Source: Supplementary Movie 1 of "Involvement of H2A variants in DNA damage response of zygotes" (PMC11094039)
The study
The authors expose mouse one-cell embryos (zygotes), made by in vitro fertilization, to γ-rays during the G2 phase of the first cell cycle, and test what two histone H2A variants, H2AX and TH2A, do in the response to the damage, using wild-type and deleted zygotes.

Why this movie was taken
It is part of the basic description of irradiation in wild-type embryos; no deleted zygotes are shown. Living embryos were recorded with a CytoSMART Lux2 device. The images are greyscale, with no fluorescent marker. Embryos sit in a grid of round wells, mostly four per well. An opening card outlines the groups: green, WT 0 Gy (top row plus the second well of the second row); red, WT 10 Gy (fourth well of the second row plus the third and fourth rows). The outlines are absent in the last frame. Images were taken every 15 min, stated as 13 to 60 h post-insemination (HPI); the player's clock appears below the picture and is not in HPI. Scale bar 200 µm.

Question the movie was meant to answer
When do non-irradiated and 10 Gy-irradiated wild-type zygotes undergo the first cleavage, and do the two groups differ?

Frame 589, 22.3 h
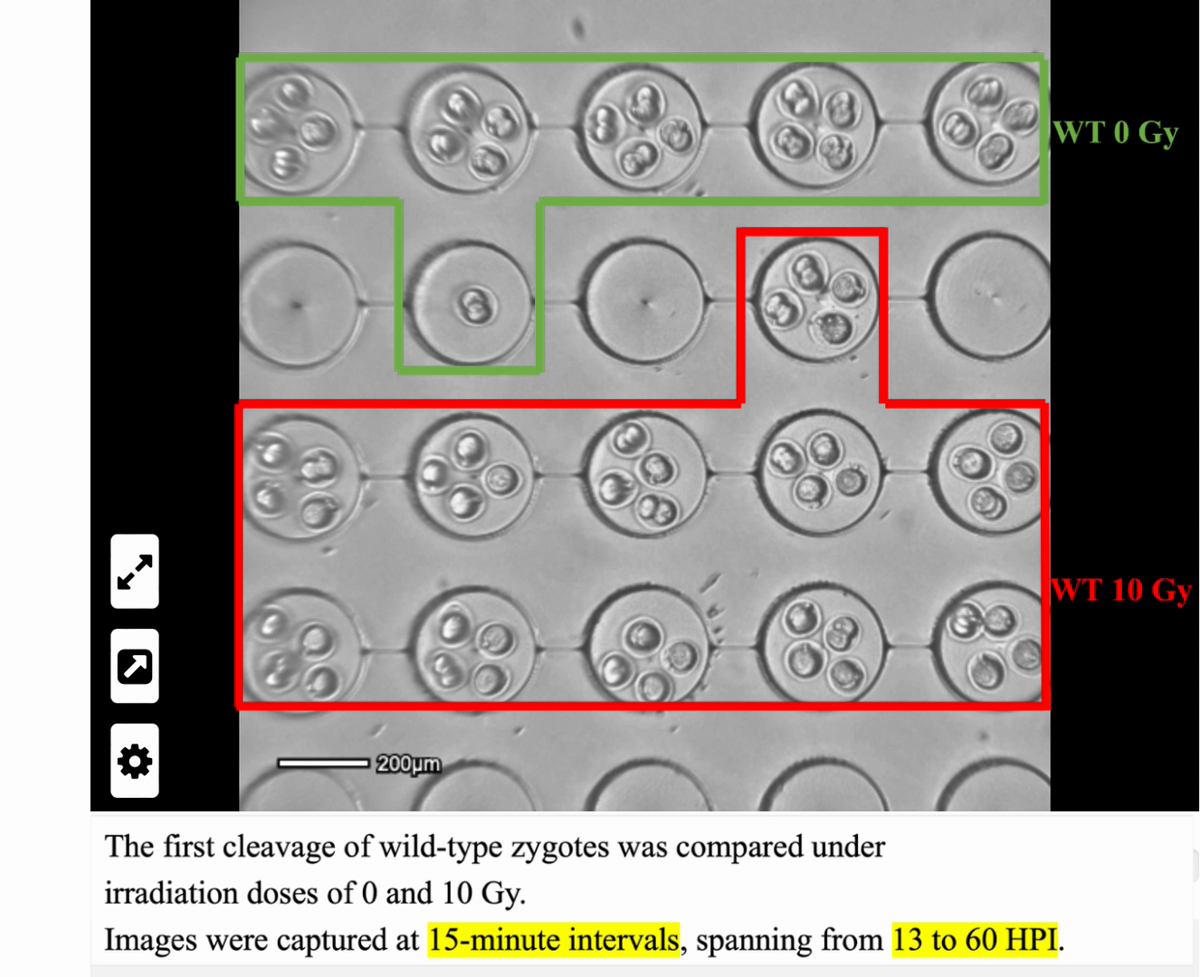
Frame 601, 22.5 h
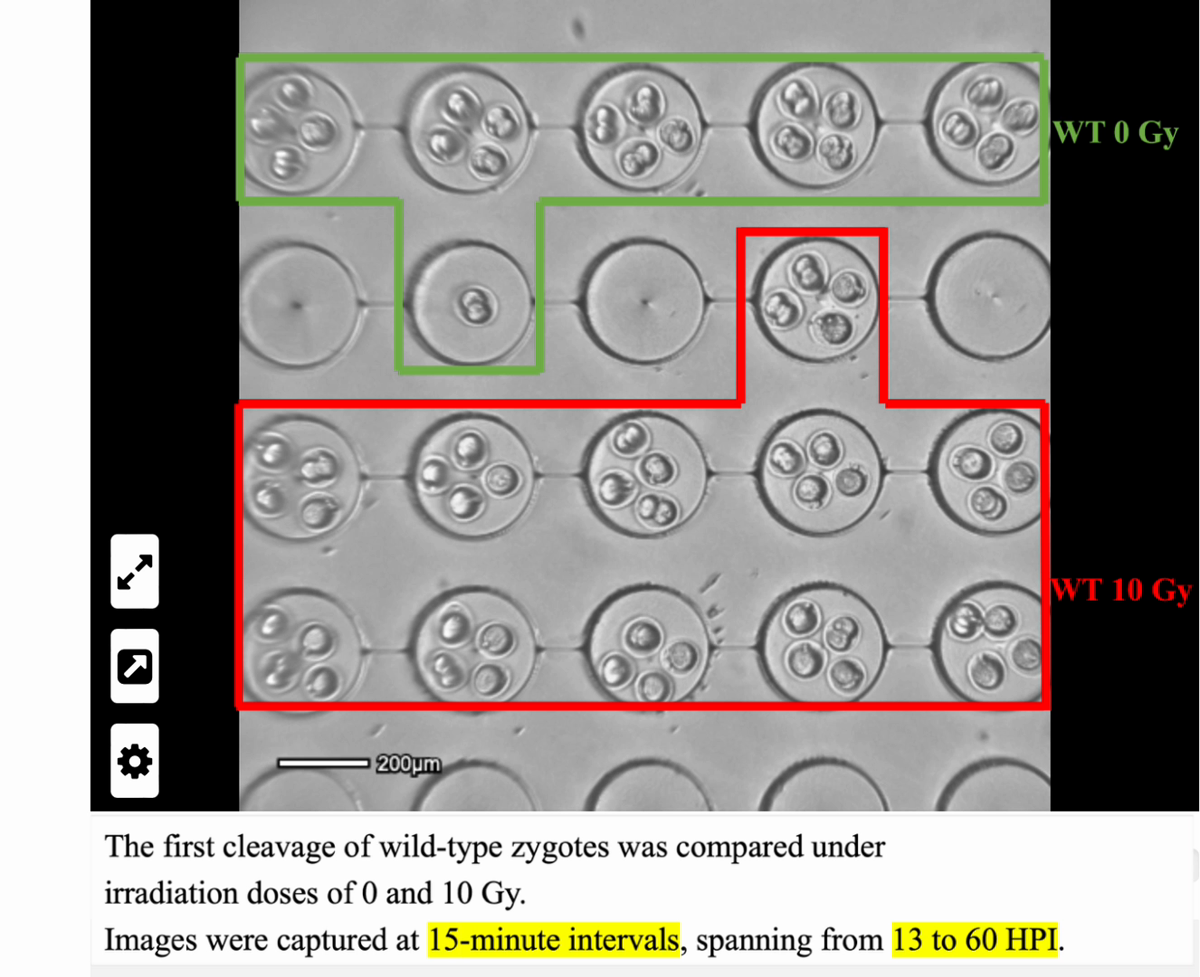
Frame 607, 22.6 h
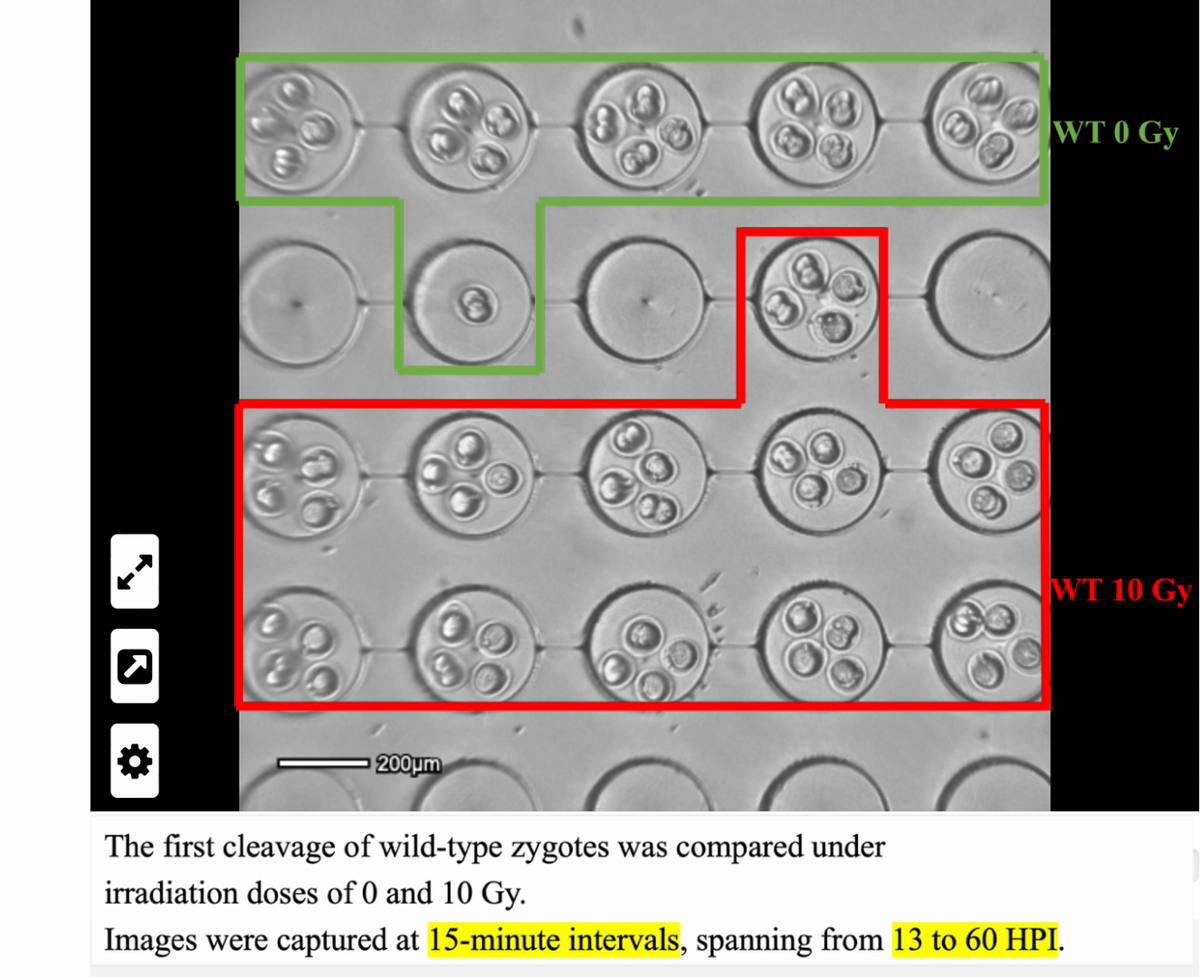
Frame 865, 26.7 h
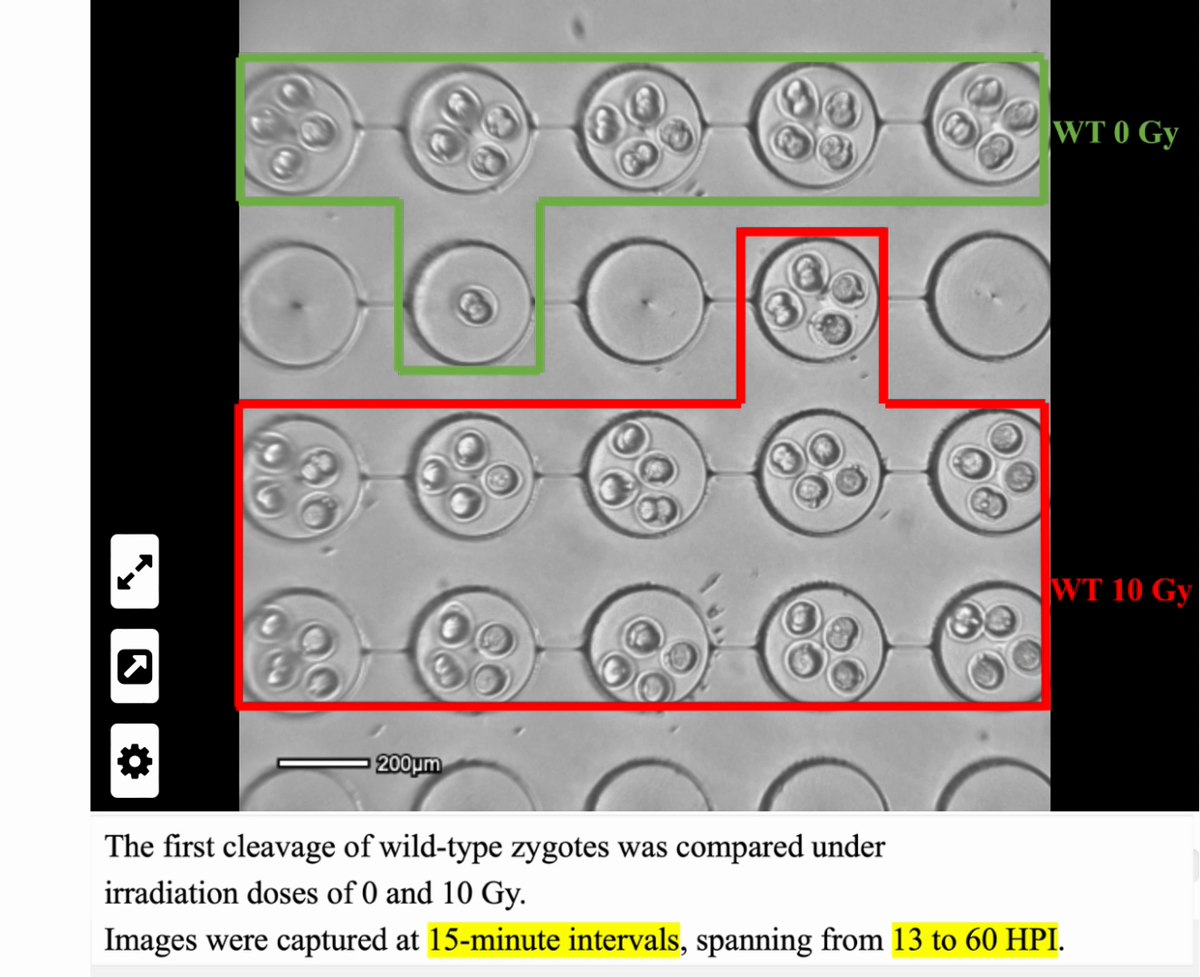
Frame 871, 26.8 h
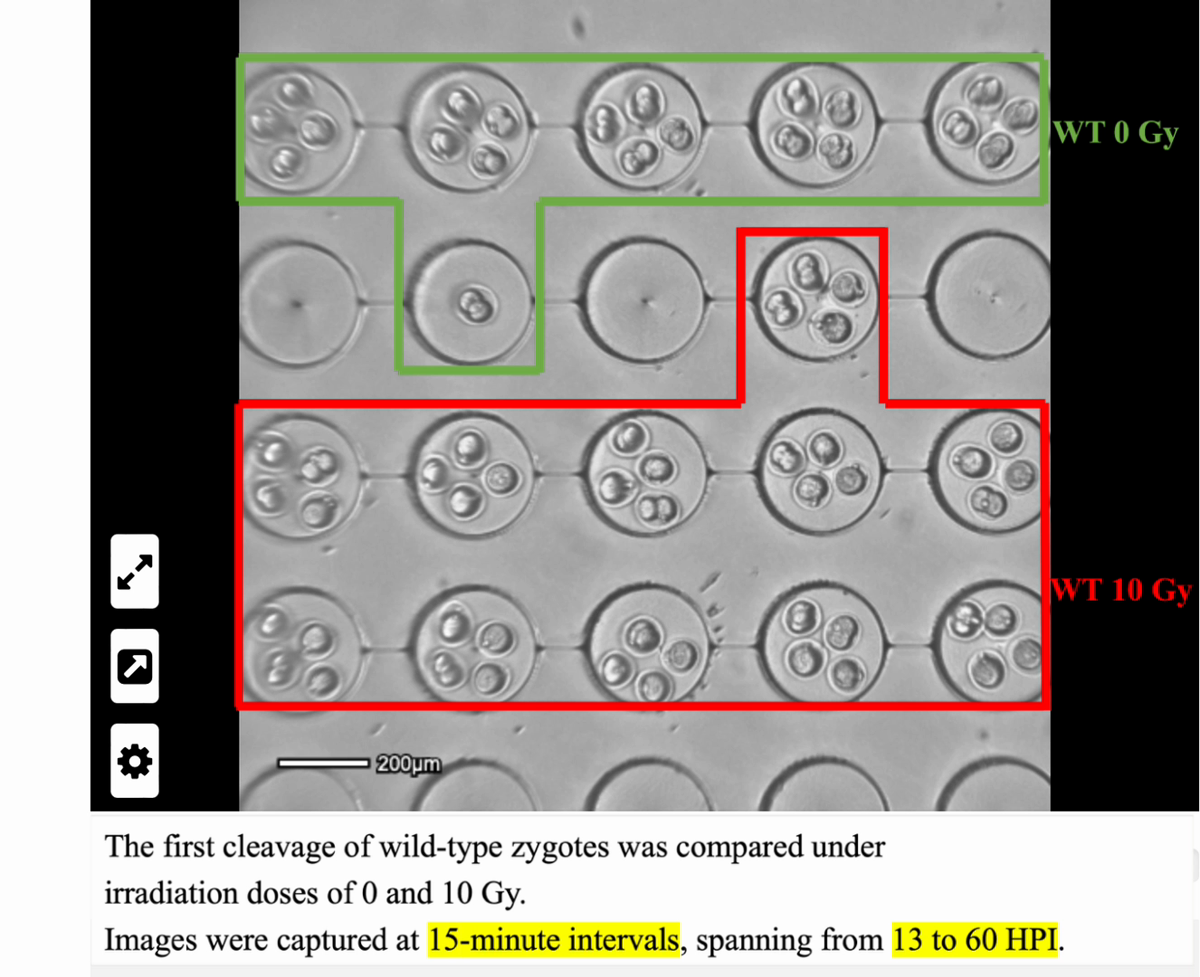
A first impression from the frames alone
Embryos released late run a shorter second cycle than embryos released early or controls. Seen: the second cycle lasts about 13-15 h in most late-released embryos, about 19 h in early-released ones and about 18.5 h in controls. Known: the long second cycle of mouse embryos normally contains a long G2 and major zygotic genome activation. Inference: preparation for genome activation, or accumulation of mitotic regulators, may continue with age while the first mitosis is held, so less waiting remains afterwards. Weakened checkpoint control or under-replicated DNA in the two-cell embryo could also shorten it.

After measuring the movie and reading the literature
Late-dividing irradiated mouse eggs divide again sooner
Most irradiated one-cell mouse embryos that were held back about 20 hours before first dividing took about 14 hours to divide again, instead of the usual 18 to 19; the cause was not tested.

The tests that would decide the cause (DNA content, nuclear-envelope breakdown, transcription, or delay without damage) cannot be run on these brightfield movies. What can be tested is whether the short second cycle is real, and in wild-type embryos it is.

Mouse zygotes given 10 Gy in G2 first cleave in two waves. Across three movies, 32 of 38 embryos released late (before 40 h) divided again in under 17 h, against 1 of 32 released early. In Movie 1, controls took 18.4 ± 1.0 h (n=21), early-released embryos a median 18.75 h (n=18) and late-released ones 14.25 h (n=19; p=8e-7). Giving every late embryo at least 20 h of follow-up and retaining undivided ones as censored leaves 14.5 against 19.0 h, so the 60 h cut-off is not the explanation. Movies 5 and 6 repeat it in wild type (7/9 vs 0/10; 11/11 vs 0/3). Deleted embryos are too few in one group each, and late H2AX-deleted ones were short in only 1 of 3.

The pattern looks like two states rather than a gradual effect. None of 75 wild-type embryos first cleaved between 21.9 and 29.75 h, and hold length does not predict the next cycle within either wave. Late first cleavages (34.4 h) lie near the second cleavages of controls (32.25 h) and early siblings (37.5 h); late second cleavages (48.5 h) lie near the siblings' third (50.75 h). This suggests embryos one cleavage behind on a programme that kept running. A 2002 title reports S-phase re-entry without cytokinesis in radiation-arrested one-cell embryos, which would make the late 'first' cleavage really the second mitosis. I could not open that paper.

Several results weaken a strict clock. The late interval (13.9 h) exceeds the control third cycle (10.75 h), alignment is off by 2-3 h, and within the late wave the second cleavage follows the first almost one for one (slope 0.90). A primed embryo running a short cycle fits that equally well. Six of 38 late embryos were not short, and three TH2A-deleted embryos released after 40 h did not divide again in roughly 17-20 h. Scoring was unblinded and the left-column wells are out of focus.

The source paper's Figs 1 and 3 plot first cleavage only, showing both waves; I found no second-cycle measurement in the text and legends read. The reader's observation stands. Its mechanisms, genome-activation readiness or accumulated regulators, are possible but undecided. Measuring DNA content in uncleaved zygotes at 28 h would separate skipped mitosis from a plain G2 hold.

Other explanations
1. Truncation or missed divisions, about 5%: difference survives at least 20 h follow-up with censoring, in three movies.
2. Mis-scored first cleavage, under 5%: clear embryos only, 24/27 late vs 0/24 early under 17 h, p=2e-9. Unblinded scoring remains a limit.
3. Mitotic regulators accumulating during a simple G2 hold, about 15%. For: slope of second on first cleavage 0.90, as expected if a primed embryo then runs a fixed short cycle. Against a graded version: rho -0.09. A saturated pool is not excluded.
4. Weakened checkpoint, under-replicated DNA, or less residual damage after longer repair, about 12%. For: H2AX-deleted early embryos, which leave arrest with too little repair by the authors' account, have long second cycles (21.9 h, n=14). Against: late WT embryos are faster than undamaged controls, which lack of damage alone cannot give.
5. Embryos that differed before irradiation, about 8%: not tested.

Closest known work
Nearest paper opened: PMC8998204 (passages): drug-damaged mouse zygotes with cleavage delay and later arrest. Same: fate of damaged zygotes after delay. Differs: no shortened second cycle in late cleavers in the passages read.
PMC11094039 (source, opened): same embryos and two-wave first cleavage; no second-cycle length found.
Closest lead, NOT opened: Jacquet et al. 2002 (reference 21 of PMC8998204), title says G2-arrested one-cell mouse embryos may re-enter S phase without cytokinesis. It may already explain, or even report, what is seen here.
Search openings only: PMC3769350, PMC7505953 (zygotic G2 arrest after oxidative damage), PMC5748970 (cyclin B1 and mitotic timing in early embryos).
Left as new, within what was searched: the measured short second cycle in late-released wild-type zygotes and its two-state form. Older closed radiation literature could not be searched.

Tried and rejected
Graded effect of hold length: no correlation, late rho -0.09, early 0.04. A strict clock fixing the time of each division: slope 0.90 within the late group speaks against it. Pronuclear breakdown from enlarged strips: unresolved, counts neither way. Automatic control timing in Movie 6: stage jumps made several first-cleavage times false (five read exactly 17.0), so not used. A third-cycle calculation in a check was a dead stub, redone in a check. Searches for second-cleavage timing after zygote irradiation: no direct match.

